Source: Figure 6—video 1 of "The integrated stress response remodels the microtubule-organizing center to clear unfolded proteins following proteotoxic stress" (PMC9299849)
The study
The authors replaced the translation factor eIF2α in cultured mouse skin squamous cell carcinoma stem cells with a wild-type version (S51) or one that cannot be phosphorylated at serine 51 (S51A). S51 cells can mount the integrated stress response; S51A cells cannot. They compare how the two cope with, and recover from, unfolded-protein stress caused by the proteasome inhibitor bortezomib.

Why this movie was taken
To follow focal adhesions live. Cells express zyxin-iRFP (cyan), a focal adhesion marker. Two panels side by side: S51 left, S51A right. A label above gives the condition: "Vehicle" in the first frame, "Bortezomib" in the last, so the movie seems to show the two conditions one after the other, probably with different cells and a restarted clock. Bortezomib cells are filmed during recovery after drug treatment; the exact recovery time is not stated for this movie. The printed clock reads 0:00:00 in the first frame and about 0:14:20 in the last; frame interval not stated. Scale bar 10 µm.

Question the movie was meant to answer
How do focal adhesions behave over about 14 min in each cell type, with vehicle and after bortezomib?

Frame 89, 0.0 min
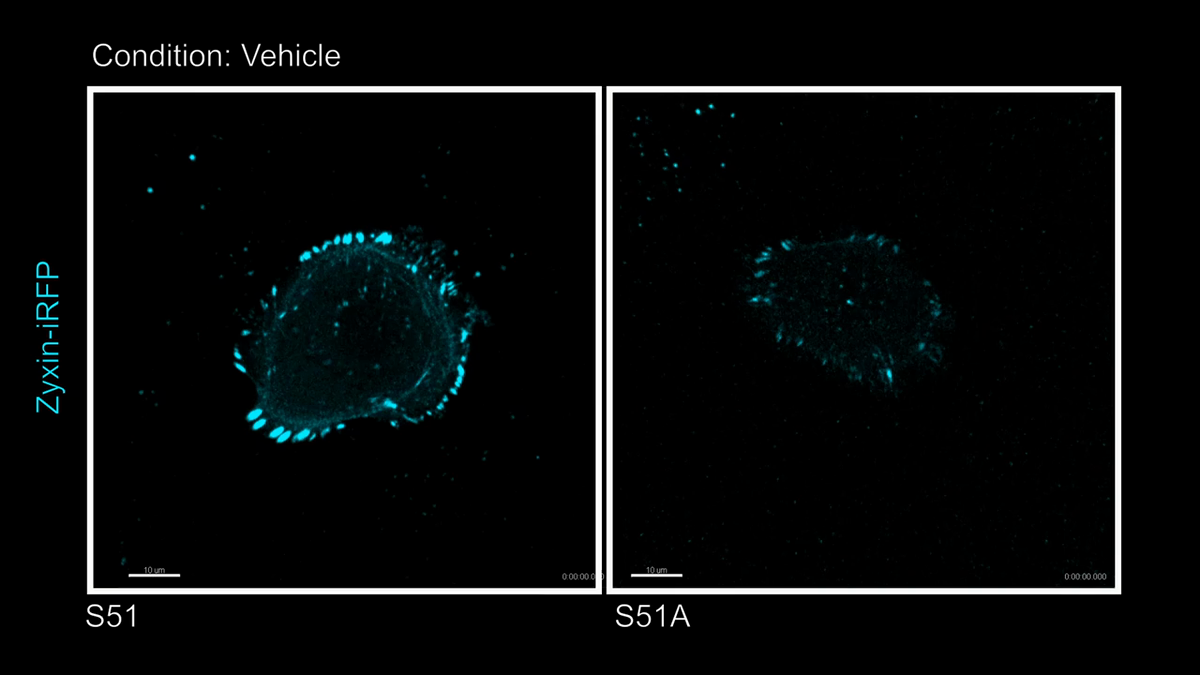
Each carcinoma stem cell grips its substrate through focal adhesions, where integrins bind matrix outside and connect inside, through talin, vinculin and other adaptors, to contractile actin. Zyxin joins adhesions under tension and helps repair and reinforce actin there, so zyxin-iRFP mainly marks maturing, load-bearing sites. Adhesions normally start small at a protruding edge, then enlarge under myosin pull or disassemble, and this turnover lets a cell spread and move. The experiment asks whether phosphorylating eIF2α, which lowers general translation while favouring selected stress-response mRNAs, affects that machinery after proteasome block overloads cells with misfolded protein.

Here, with vehicle only, both cells are already spread and anchored at their margins. The S51 cell holds thick, elongated adhesions in rows on opposite flanks, while one stretch of edge carries many fine, faint ones that are probably young adhesions under a protrusion. Weaker zyxin along arcs inside the margin probably marks actin bundles bearing tension. The S51A cell has smaller, dimmer adhesions clustered around its edge, and few obvious arcs. That may mean less mature adhesions, but one cell per genotype and possibly unequal reporter expression cannot establish a genotype effect, and a single frame cannot show turnover.

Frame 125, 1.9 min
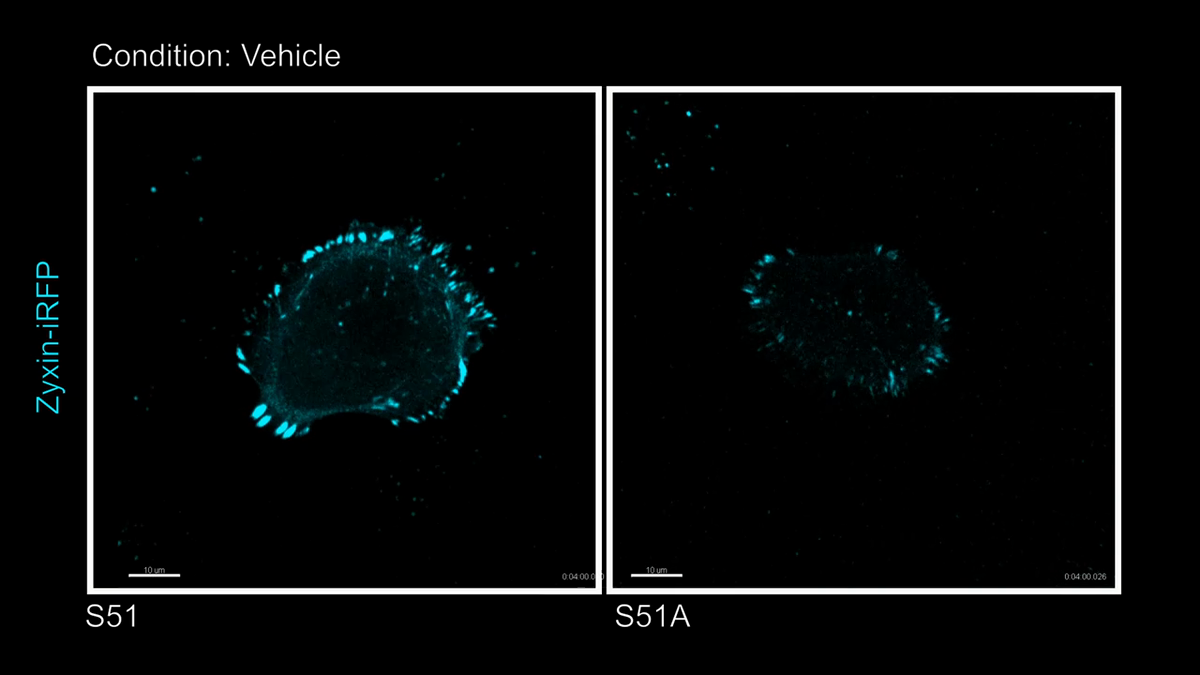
By the printed clock, four minutes have passed, and the S51 cell is building grip on one side while releasing it on the other. Along its protruding flank, the fine, faint adhesions gain zyxin and lengthen into distinct radial streaks, gradually from one time point to the next. This supports the earlier guess that they were young: myosin-driven actin probably pulls on them, and that tension recruits zyxin. Fresh faint adhesions also appear just beyond the thick upper row, so the edge is probably advancing past its older anchors.

On the opposite side, the cell loses the smaller adhesions next to the thick corner plaques, and that margin bows inward, as expected when contractile actin pulls on an edge with fewer anchors. The corner plaques persist. The inner arc beside the lower flank fades, suggesting that the bundle loses tension or is remodelled.

The S51A cell also divides its labour between two sides. It draws its upper margin in by about 3 µm as adhesions there fade, and extends its lower flank by up to about 4 µm behind a faint zyxin fringe in which new short streaks appear. Both untreated cells can therefore turn adhesions over and move their edges within minutes.

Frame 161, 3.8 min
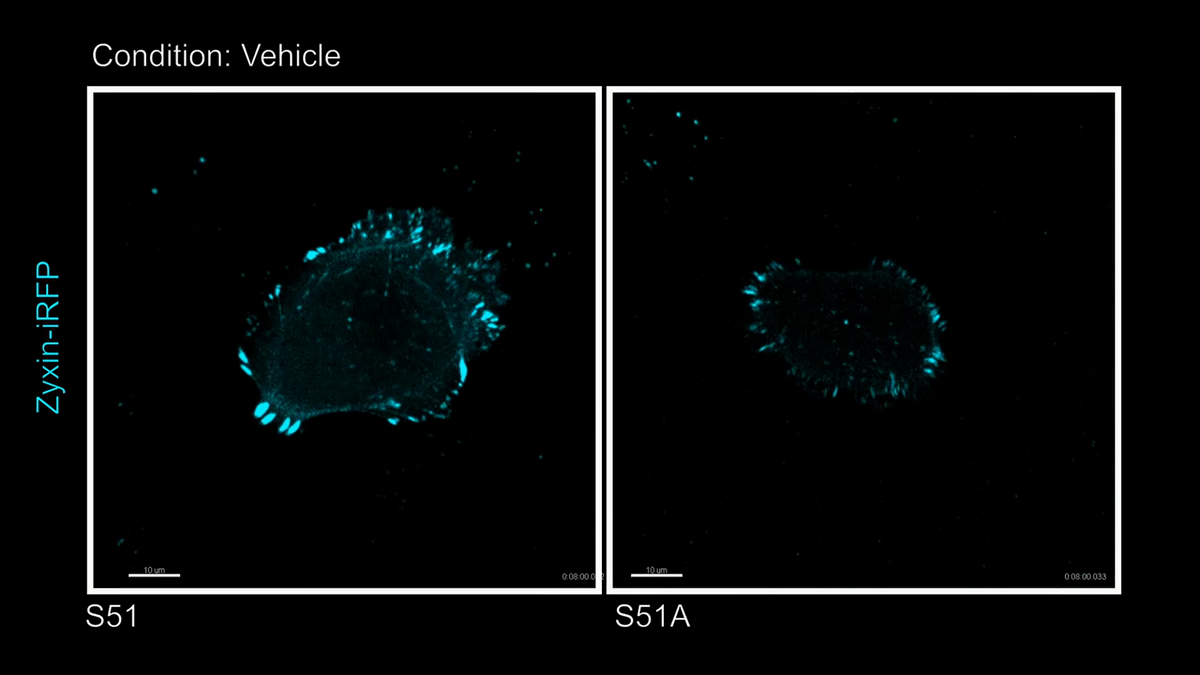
By eight minutes on the printed clock, the S51 cell is pushing its edge forward and replacing the adhesions behind it. A fan several micrometres deep spreads first beyond the thick upper row, and then another forms along the adjoining flank. Both fill with fine adhesions and diffuse zyxin, probably lamellipodia driven by branched actin. This strengthens the earlier inference that the edge was advancing past its anchors.

As the upper fan grows, much of the old row behind it steadily shrinks, so zyxin leaves those sites and the adhesions probably disassemble. Lower tension or faster integrin release could both explain this. Some flank adhesions instead thicken, and the corner plaques opposite persist, still bracketing the inward-curved margin: turnover is local, not cell-wide.

The S51A cell also protrudes and anchors, on a smaller scale. Its lower margin creeps out another 3 µm or so along a broad front, and new slender adhesions brighten outside the older ones, while the upper margin is drawn in by about as much between its anchored ends. Its advance is shallower than the S51 fan, which reaches about 7 µm, but the sequence of protrusion, then adhesion, is the same.

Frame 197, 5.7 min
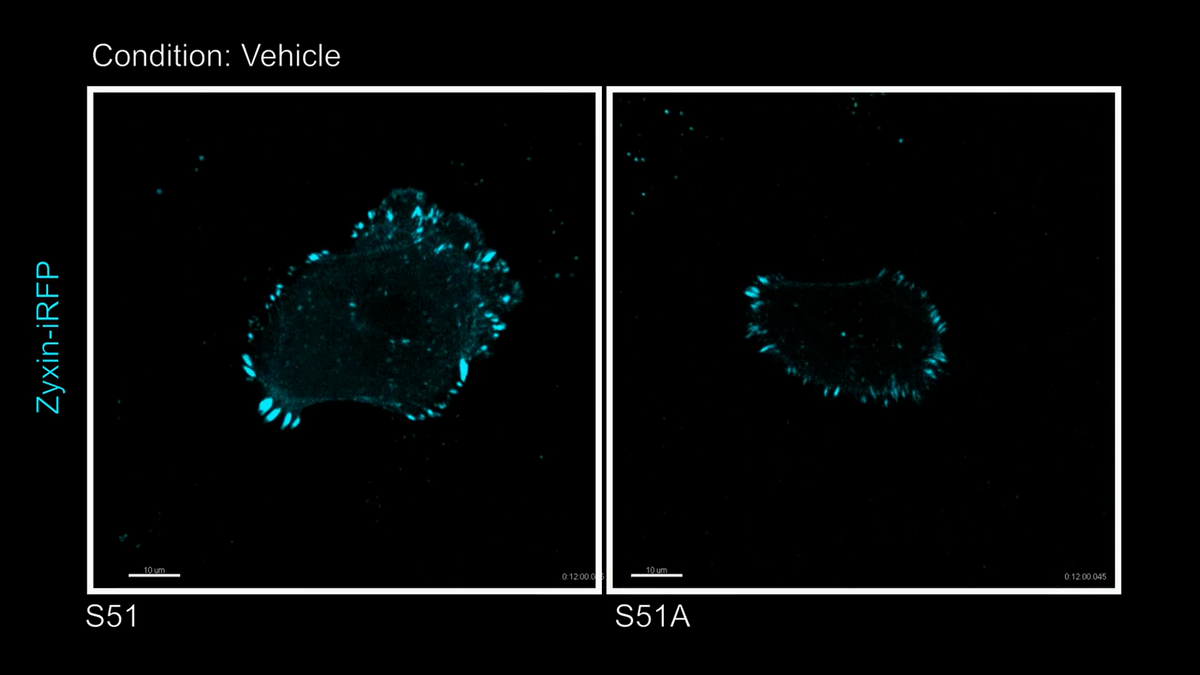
By twelve minutes on the printed clock, the S51 cell is turning its new protrusion into anchored territory and then pushing on from it. In the upper fan, the crowd of fine adhesions resolves into fewer, brighter, separate ones: some gain zyxin, which fits myosin pulling through new actin links, while others disappear. Faint lobes then spread beyond them, so protrusion and adhesion maturation seem to alternate. The zyxin arc along the fan's base persists, probably a contractile actin bundle at the lamella boundary.

At the opposite side, the concave margin draws further inward. Its corner plaques shift only slightly toward the cell centre, probably sliding under load rather than letting go, so the rear is not yet released.

The S51A cell contracts its upper margin into a smoother concave arc with zyxin along it, hung between brightening end adhesions. Its lower margin has nearly stopped advancing, but the adhesions laid down there stay and brighten. This suggests that it too can load actin bundles and mature new adhesions, on a smaller scale than the S51 cell.

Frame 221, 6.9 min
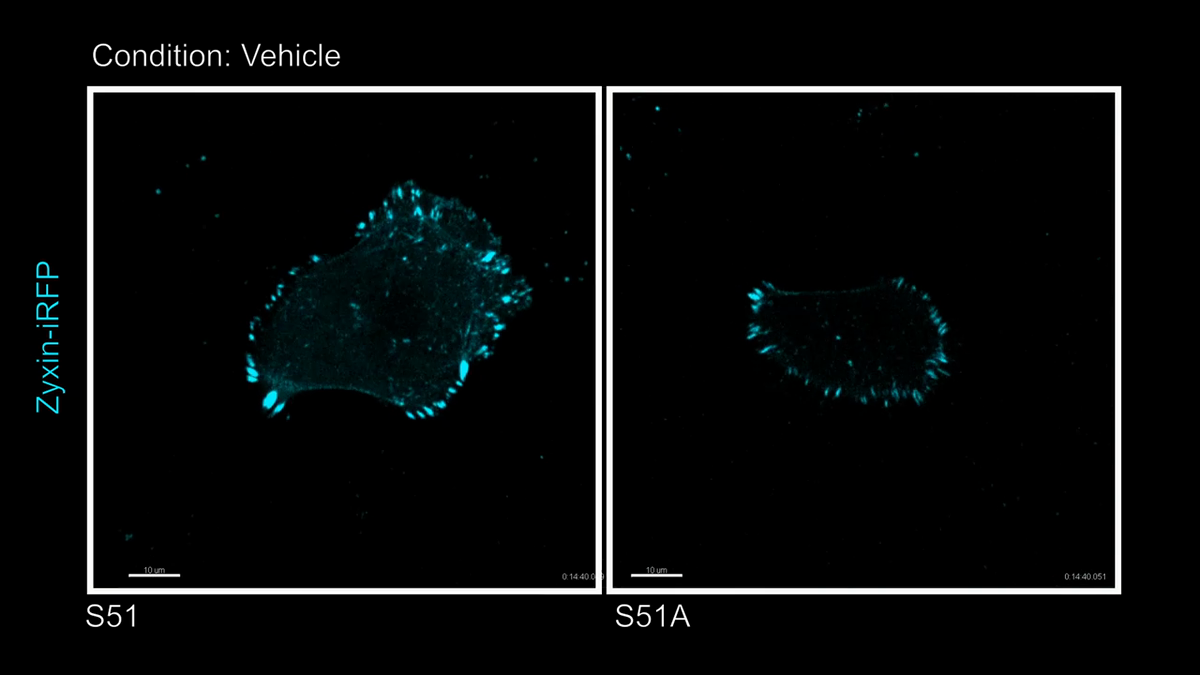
By 14:40 on the printed clock, the S51 cell has begun to let go at its rear, the step still missing at the last note. The cluster of corner plaques shrinks one by one, starting with those nearest the concave margin, until one large plaque with a small neighbour dominates. That survivor has moved toward the cell body as the margin bows deeper. Contractile pull probably helps slide and unload these sites, although calpain cleavage or integrin endocytosis could also contribute. At the margin's other end, adhesions thicken, perhaps because they now carry more load.

At the front, the cell anchors the tip of its fan with new bright adhesions, and the side lobe fills with fine ones. The arc at the fan's base breaks up into fainter strands, so that bundle is probably being remodelled as the lamella advances.

The S51A cell retracts its upper margin a little further and loses some adhesions at the ends. It keeps its lower anchors, but the margin there no longer advances, so its footprint now shrinks from one side.

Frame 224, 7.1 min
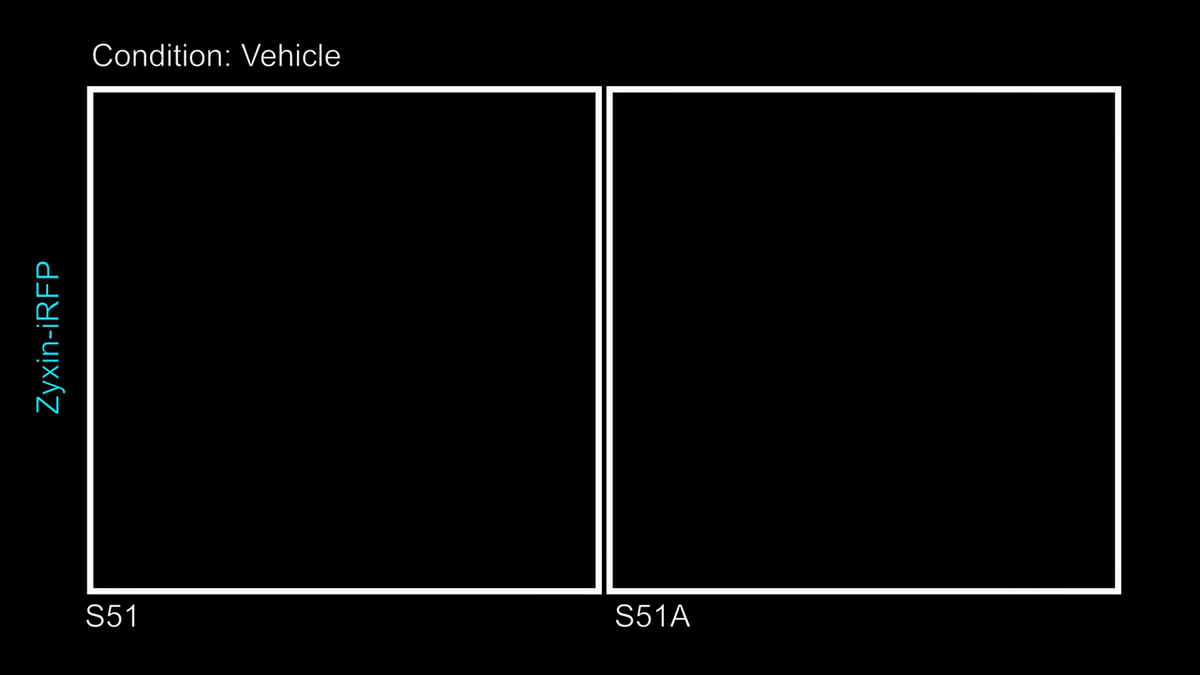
The cells did nothing visible in this interval: both vanish at once, along with the clock and scale bars, so this is a blank between clips and not zyxin leaving every adhesion. The label still reads vehicle, so the untreated record ends at about 14:40.

That record leaves a baseline. The untreated S51 cell coupled protrusion, adhesion maturation and partial rear release within a quarter of an hour. The S51A cell did a smaller version of the same, extending and anchoring its lower margin early, then drawing in the opposite one, and it ended with more zyxin-rich adhesion area than it began with. Adhesion turnover and maturation therefore do not require eIF2α phosphorylation in unstressed cells, though one cell per genotype cannot show whether the rate or pattern differs.

If the bortezomib clip follows, it will probably show different cells, so any contrast with these two will be between cells, not a change within one.

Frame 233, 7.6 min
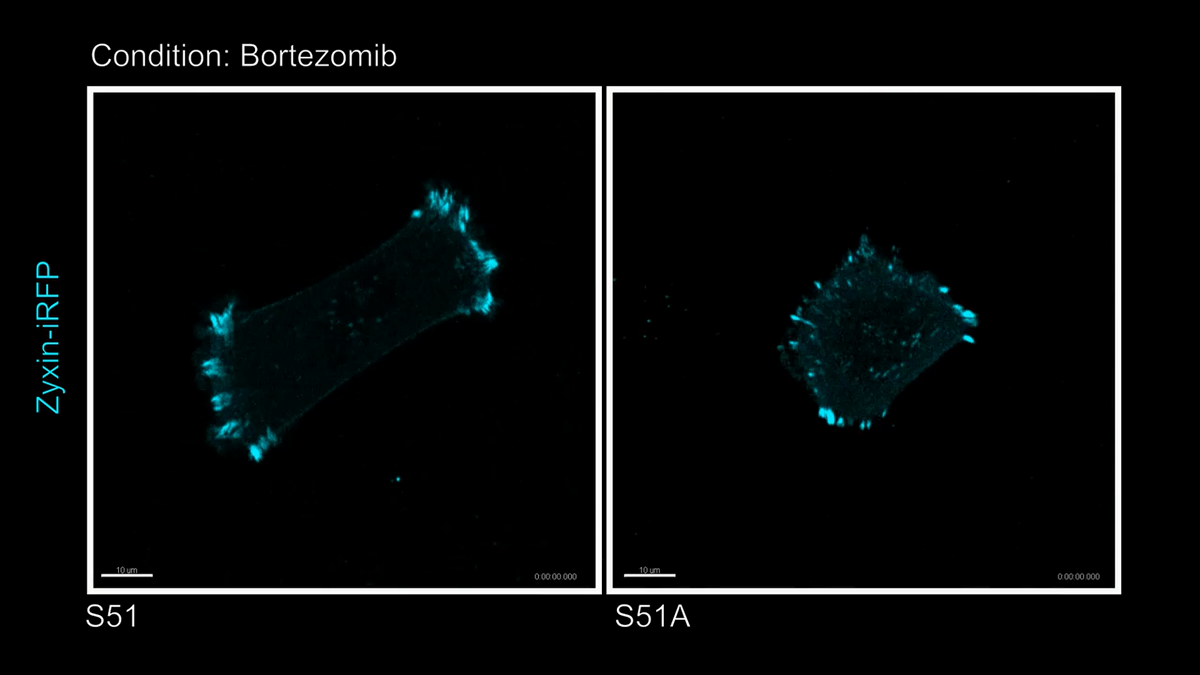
The record now restarts at zero with bortezomib-treated cells, apparently different ones, so this is a new starting state and not a change in the earlier pair. Bortezomib blocks the proteasome and misfolded proteins accumulate. S51 cells can answer by phosphorylating eIF2α, which curbs general translation and favours messages such as ATF4, while S51A cells cannot.

The S51 cell is stretched about 65 µm between two ends, each gripped by thick clusters of zyxin-rich adhesions. Its long sides bow inward with almost no adhesions, as expected when contractile actin is strung between two anchored ends. Faint zyxin fringes beyond the clusters may be small protrusions.

The S51A cell is roughly half as long, with shorter, separate adhesions around most of its edge, the largest at two corners, and small streaks beneath its body. Its traction may be weaker or less polarized, but its vehicle counterpart also had small adhesions, so stress need not be the cause. Turnover cannot be judged yet.

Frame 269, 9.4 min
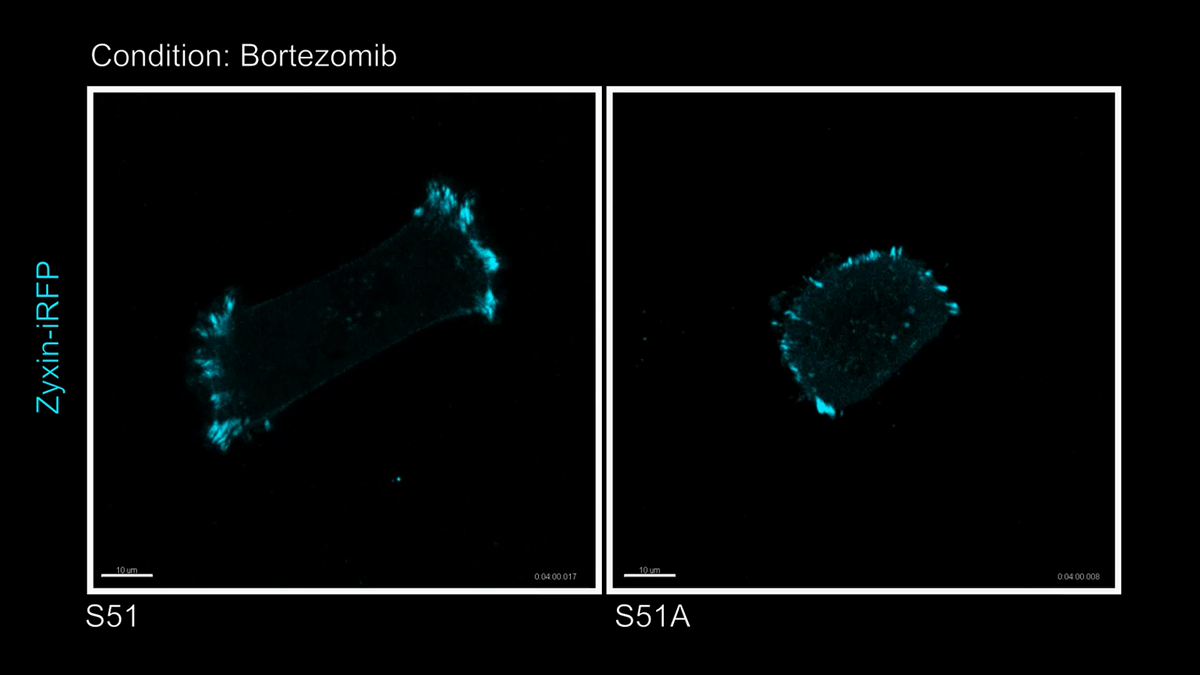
Four minutes into recovery filming, both cells are still turning adhesions over, so this proteasome stress has not frozen the machinery in either one. The S51A cell shrinks its footprint. It first draws in its pointed tip, and a rounded margin with a dense row of zyxin-rich adhesions forms there, probably under actomyosin pull. It then gradually loses the small adhesions beside its large lower plaque and many streaks beneath its body. The lowest anchor at the opposite corner holds until late, then disappears, and the margin between the corners pulls in. Faint zyxin-positive lobes extend briefly from one flank, probably ruffles, without becoming a broad anchored fan.

The S51 cell keeps its two-ended grip and length. At one end it loses the outer corner cluster while the neighbouring cluster thickens, apparently shifting load, and the adjoining long side moves inward. Fine adhesions also extend slightly outward there, suggesting limited protrusion. S51A retraction might reflect weaker anchorage or stronger contraction; zyxin alone cannot distinguish them.

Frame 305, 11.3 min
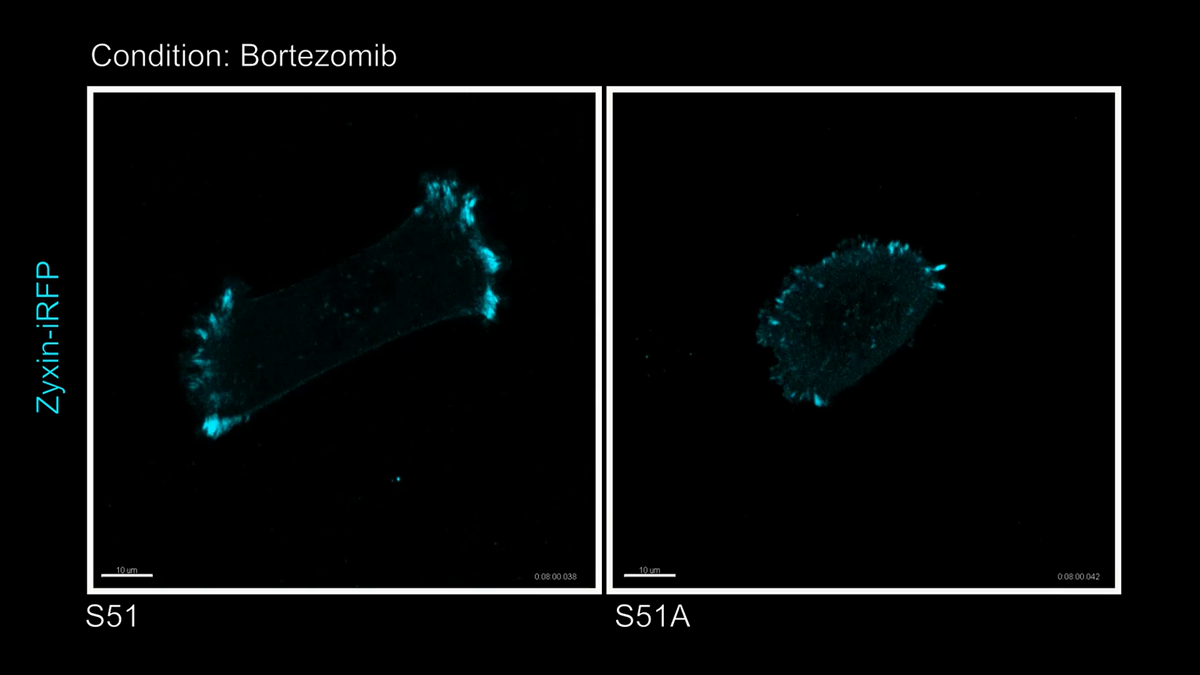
By eight minutes on the printed clock, the S51A cell has largely stopped shrinking and is redistributing its grip. Its large lower plaque loses zyxin steadily, so that anchor is probably being unloaded and disassembled. At the opposite corner, a new adhesion brightens ahead of the existing pair while the rearmost fades and the margin behind it draws in. The dense zyxin row along the rounded margin breaks into separate short adhesions with a faint fringe beyond. The far flank pushes out small scalloped lobes, some with fine adhesions, which last longer than the earlier ruffles and are probably small protrusions. They remain narrow, and few adhesions there enlarge, so protrusion may be outpacing maturation.

The S51 cell keeps its long, two-ended grip. It condenses one corner cluster into a compact plaque, losing a small neighbour along the adjoining side, as contractile pull could do. The edge beside it creeps outward as its adhesions sharpen into radial streaks, so this stressed cell can still protrude and reinforce locally.

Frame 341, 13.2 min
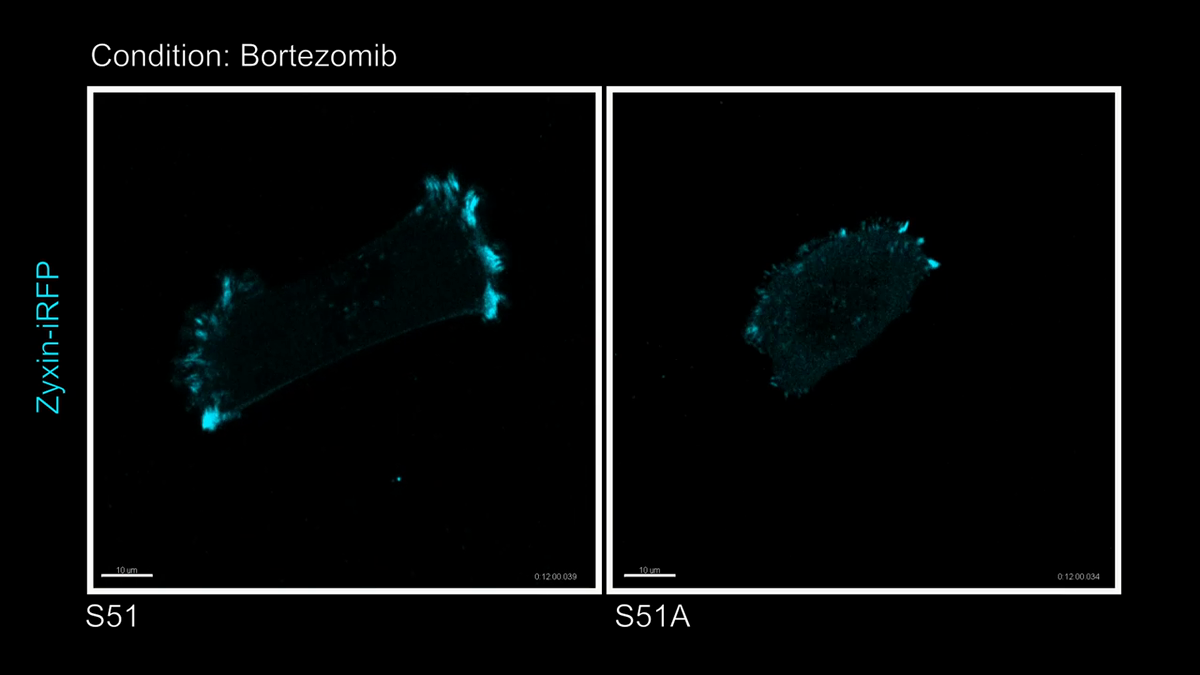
The S51A cell now completes a step it had not shown before: it pushes its rounded upper margin out by about 4 µm and anchors the new edge. A faint fringe advances beyond the dense zyxin row and fills with fine adhesions. A few of these then thicken into bright, separate anchors while the old row behind fades, so stressed S51A cells can still load and mature new adhesions. That weakens the suggestion that protrusion outpaces maturation, at least at this margin; along the far flank most adhesions stay small. At the neighbouring corner one anchor enlarges, then slides slightly inward as its partner disappears.

At the lower tip, the cell tries to renew its grip and fails. As the last of the large plaque disperses, a cluster of short adhesions builds up beside it until about 11:00, then loses most of its zyxin within about 40 s, and the tip withdraws. New anchors do not make up for those lost: total zyxin-rich adhesion area keeps falling, while the cell shifts toward its rounded margin.

The S51 cell keeps nearly all its thick end clusters. Its lower long side bows further inward and the adjoining plaque slides inward without losing zyxin, probably under actomyosin pull, while a small lobe with fine adhesions spreads at the same end's other corner.

